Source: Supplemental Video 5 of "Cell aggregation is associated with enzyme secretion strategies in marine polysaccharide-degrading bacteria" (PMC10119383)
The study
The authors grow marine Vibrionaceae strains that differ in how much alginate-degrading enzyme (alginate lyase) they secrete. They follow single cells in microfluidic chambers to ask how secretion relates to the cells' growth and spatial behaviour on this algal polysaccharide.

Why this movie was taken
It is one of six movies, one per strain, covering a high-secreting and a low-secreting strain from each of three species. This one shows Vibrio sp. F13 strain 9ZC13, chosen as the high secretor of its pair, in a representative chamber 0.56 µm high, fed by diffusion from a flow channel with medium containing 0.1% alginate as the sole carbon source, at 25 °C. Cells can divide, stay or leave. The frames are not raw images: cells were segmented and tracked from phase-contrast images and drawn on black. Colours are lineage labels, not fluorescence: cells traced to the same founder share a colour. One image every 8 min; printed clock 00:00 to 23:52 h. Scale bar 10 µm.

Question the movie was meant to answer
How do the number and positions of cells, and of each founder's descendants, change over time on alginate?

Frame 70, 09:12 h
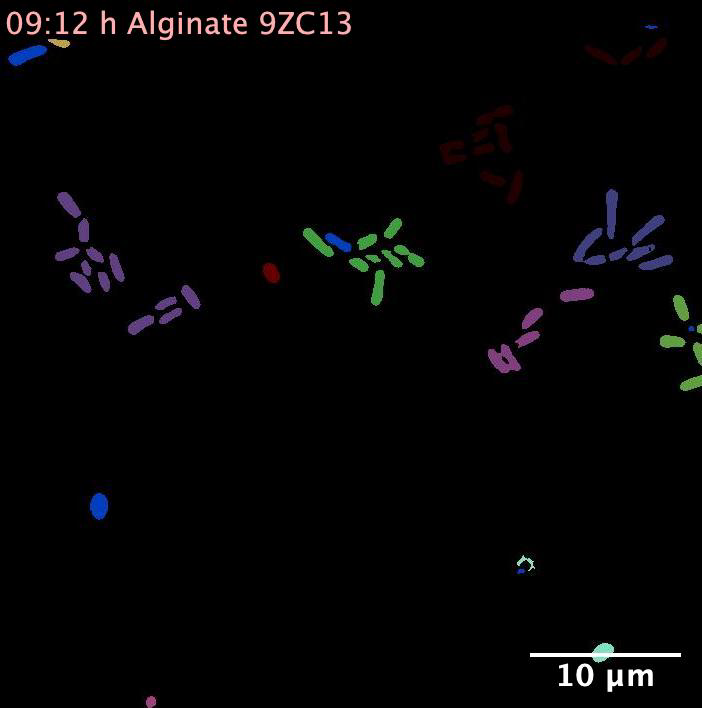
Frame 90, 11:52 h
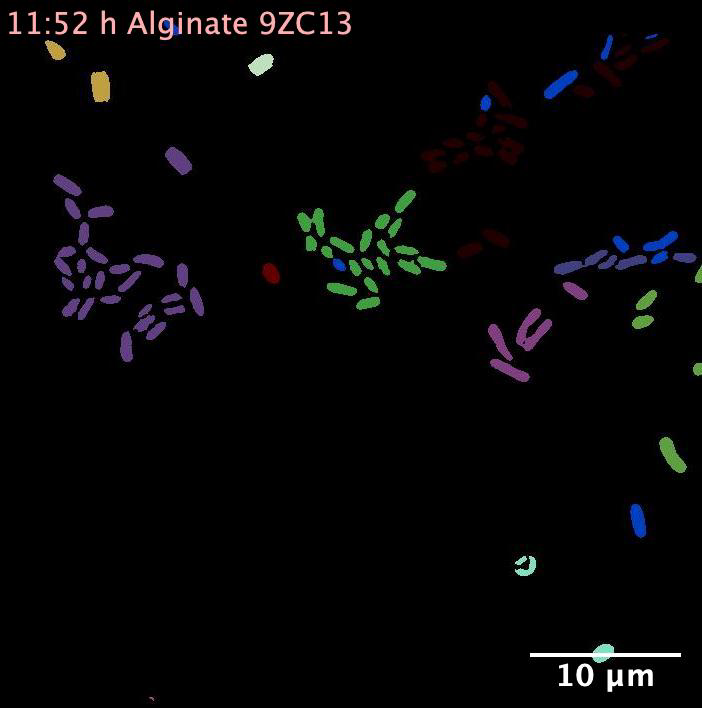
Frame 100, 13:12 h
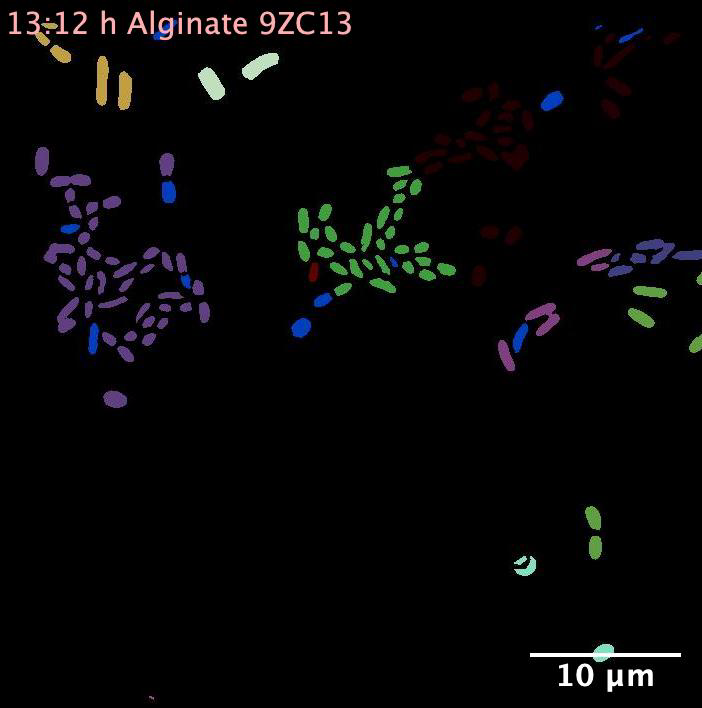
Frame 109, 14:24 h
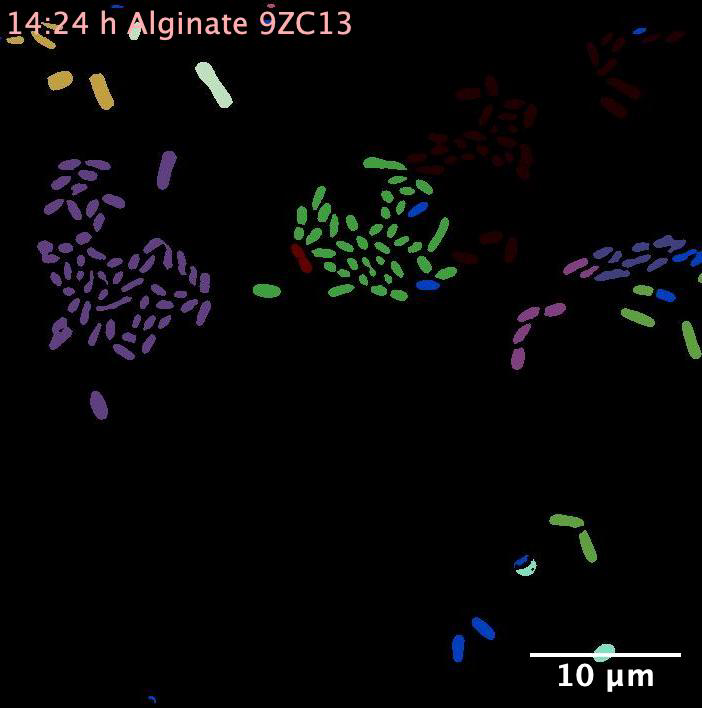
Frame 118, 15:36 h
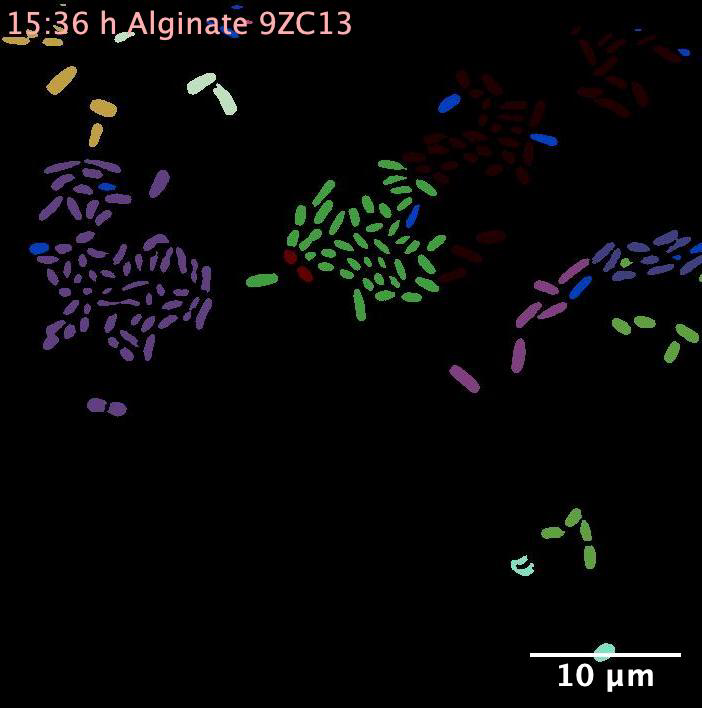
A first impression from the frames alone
Clusters spread while cells keep gaps and nearly constant ground per cell. The clusters widen and add cells, but outlines inside remain separated, with the notes estimating about 1.7 µm² of ground per cell throughout. Cells shrink yet the spacing does not tighten, so simple pushing by touching bodies does not obviously explain expansion. Secreted polymer, swollen alginate, surface appendages or small active movements could hold cells apart. The summary reports that the low secretor packs into a continuous layer, which makes spacing a possible strain trait. Segmentation that trims outlines could create part of the gaps, although constant centre-to-centre spacing would survive trimming.

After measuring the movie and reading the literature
Gaps between crowded cells are probably mostly tracing artefact
Cell centres in these clusters do stay about 1 µm apart as the clusters grow, but the dark gaps between them are a poor sign of a real spacer, because the same cells are drawn thinner when neighbours crowd in and their outlines flicker more there; whether the bodies actually touch cannot be settled without the raw images.

What cannot be tested comes first: these frames are drawn outlines, so true cell edges are unseen. Contact between bodies, and the cause of the thinning, remain inference.

The observation holds from frame 100. Interior cells keep 1.68 ± 0.11 µm² of ground and 0.98 µm between nearest centres, without trend, while drawn area falls from 0.49 to 0.38 µm². The purple colony goes from 43 to 122 cells at 1.8 µm², the green from 31 to 80 at 1.6. Before frame 100 there are too few interior cells.

The reading that something holds the cells apart is not supported, because the outlines change with crowding. In 6 of 6 movies drawn width falls from isolated cells to edge cells to cells one layer in; beyond that it stops falling in two movies. Following single cells here, 84 of 98 that gained three or more neighbours were drawn thinner, by 13% at the median, and 24 of 35 that lost three or more were not. In frame 173 outlines lose 17% and regain it within 8 min while centres barely move, most in the crowd. That is the only large collapse in 79 frames, but smaller one-frame noise also rises with crowding. Bodies do not shrink and recover so fast; segmentation does. Some slow real shrinking may be added.

Whether bodies touch is less certain. Parallel neighbours are most often 0.78-0.82 µm apart, about one isolated width (0.82), while outlines are 0.5 µm wide. Yet only 27-32% of such interior pairs are that close. Across movies the match is within 12% in 5 of 6; 1F111 fails (0.92 against 0.74). Dilating outlines fills 9ZC13 less well than 9ZC77, so real voids probably remain. I put near-contact with crowding-dependent trimming at 75%.

The proposed strain trait shrinks on inspection. 9ZC77 has the same gaps, and at matched depth its ground is also nearly flat in time. 9ZC13 takes about 20% more, but its isolated cells are about 27% larger in outline, with one chamber per strain.

The paper shows the gaps (Fig. 3E, F) without comment; Figs 3-5 and the supplement legends give counts, growth and a lattice model, not spacing. Supplementary figure images could not be opened. The nearest opened paper, PMC9710168, describes shade-off and low, fluctuating mask widths in phase contrast. What is left as new is the demonstration that these movies have it.

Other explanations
(1) Polymer, alginate or appendages hold cells apart, about 10%. For: constant centre distance; 9ZC13 has about 20% more ground than 9ZC77 at matched depth; poorer dilation fill; most parallel pairs beyond 0.82 µm. Against: side-by-side mode 0.78 µm in both strains; a spacer does not predict one-frame thinning or thinner outlines on crowding. No stain or enzyme test exists.
(2) Crowded cells truly thin or shorten (starvation, pressure), about 15%. For: width falls with depth in 6 of 6 movies and along single tracks; true shortening is compatible with all data. Against: frame-173 reversal; widening when neighbours leave; flat centre distance while outlines shrink. Partly additive with the favoured reading.
(3) Unsegmented cells inflate ground: real but partial, 0-9% lower median in the main movie after adding them, up to 27% in ZF270.
(4) Active small movements: not supported at this interval (median shift 0.05-0.06 µm per 8 min, linked cells only); faster jitter untested.

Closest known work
Nearest opened: PMC9710168 (SyMBac, passages): phase-contrast monolayer colonies show shade-off near the centre and halo with darker cells at the edge; masks from human-annotated training fluctuate unrealistically in width and shift low. Same kind of artefact; other organisms and software, and in the passages read no width-versus-neighbour or gap test. PMC11368818 (passages): size bias from diffraction and projection, mostly fluorescence; uses aligned packed cells to estimate true mean width, as in my side-by-side test. PMC11493405 (passages): same group, ZF270 on alginate, same pipeline; dense lineage groups, no spacing measure seen. PMC10119383: source. Not opened (abstract only): PMC4208374, mechanics and cell density in E. coli microcolonies. Left as new: only the numbers showing this artefact in these movies; no new biology shown.

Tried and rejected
Pooled compaction of 9ZC77 (1.8 to 1.17 µm²): mostly more deep cells, since matched-depth ground changes only 4-7%; dropped as a strain contrast. Successive-frame width test: about 1%, not informative, replaced by whole tracks. Detrended frame-to-frame outline area against nearest distance: rho 0.30, p 0.007, and against ground rho 0.25, p 0.03, positive and so slightly against independence of spacing and outline. Nearest distance 0 at frame 180 in other movies and doubled counts: my duplicate frame, removed in later calls. First segmentation gave no output, redone in a check. Blue label cells were kept. Tracks are my own nearest-centre links, split on a 25% length drop; neighbour loss can itself come from segmentation dropout.

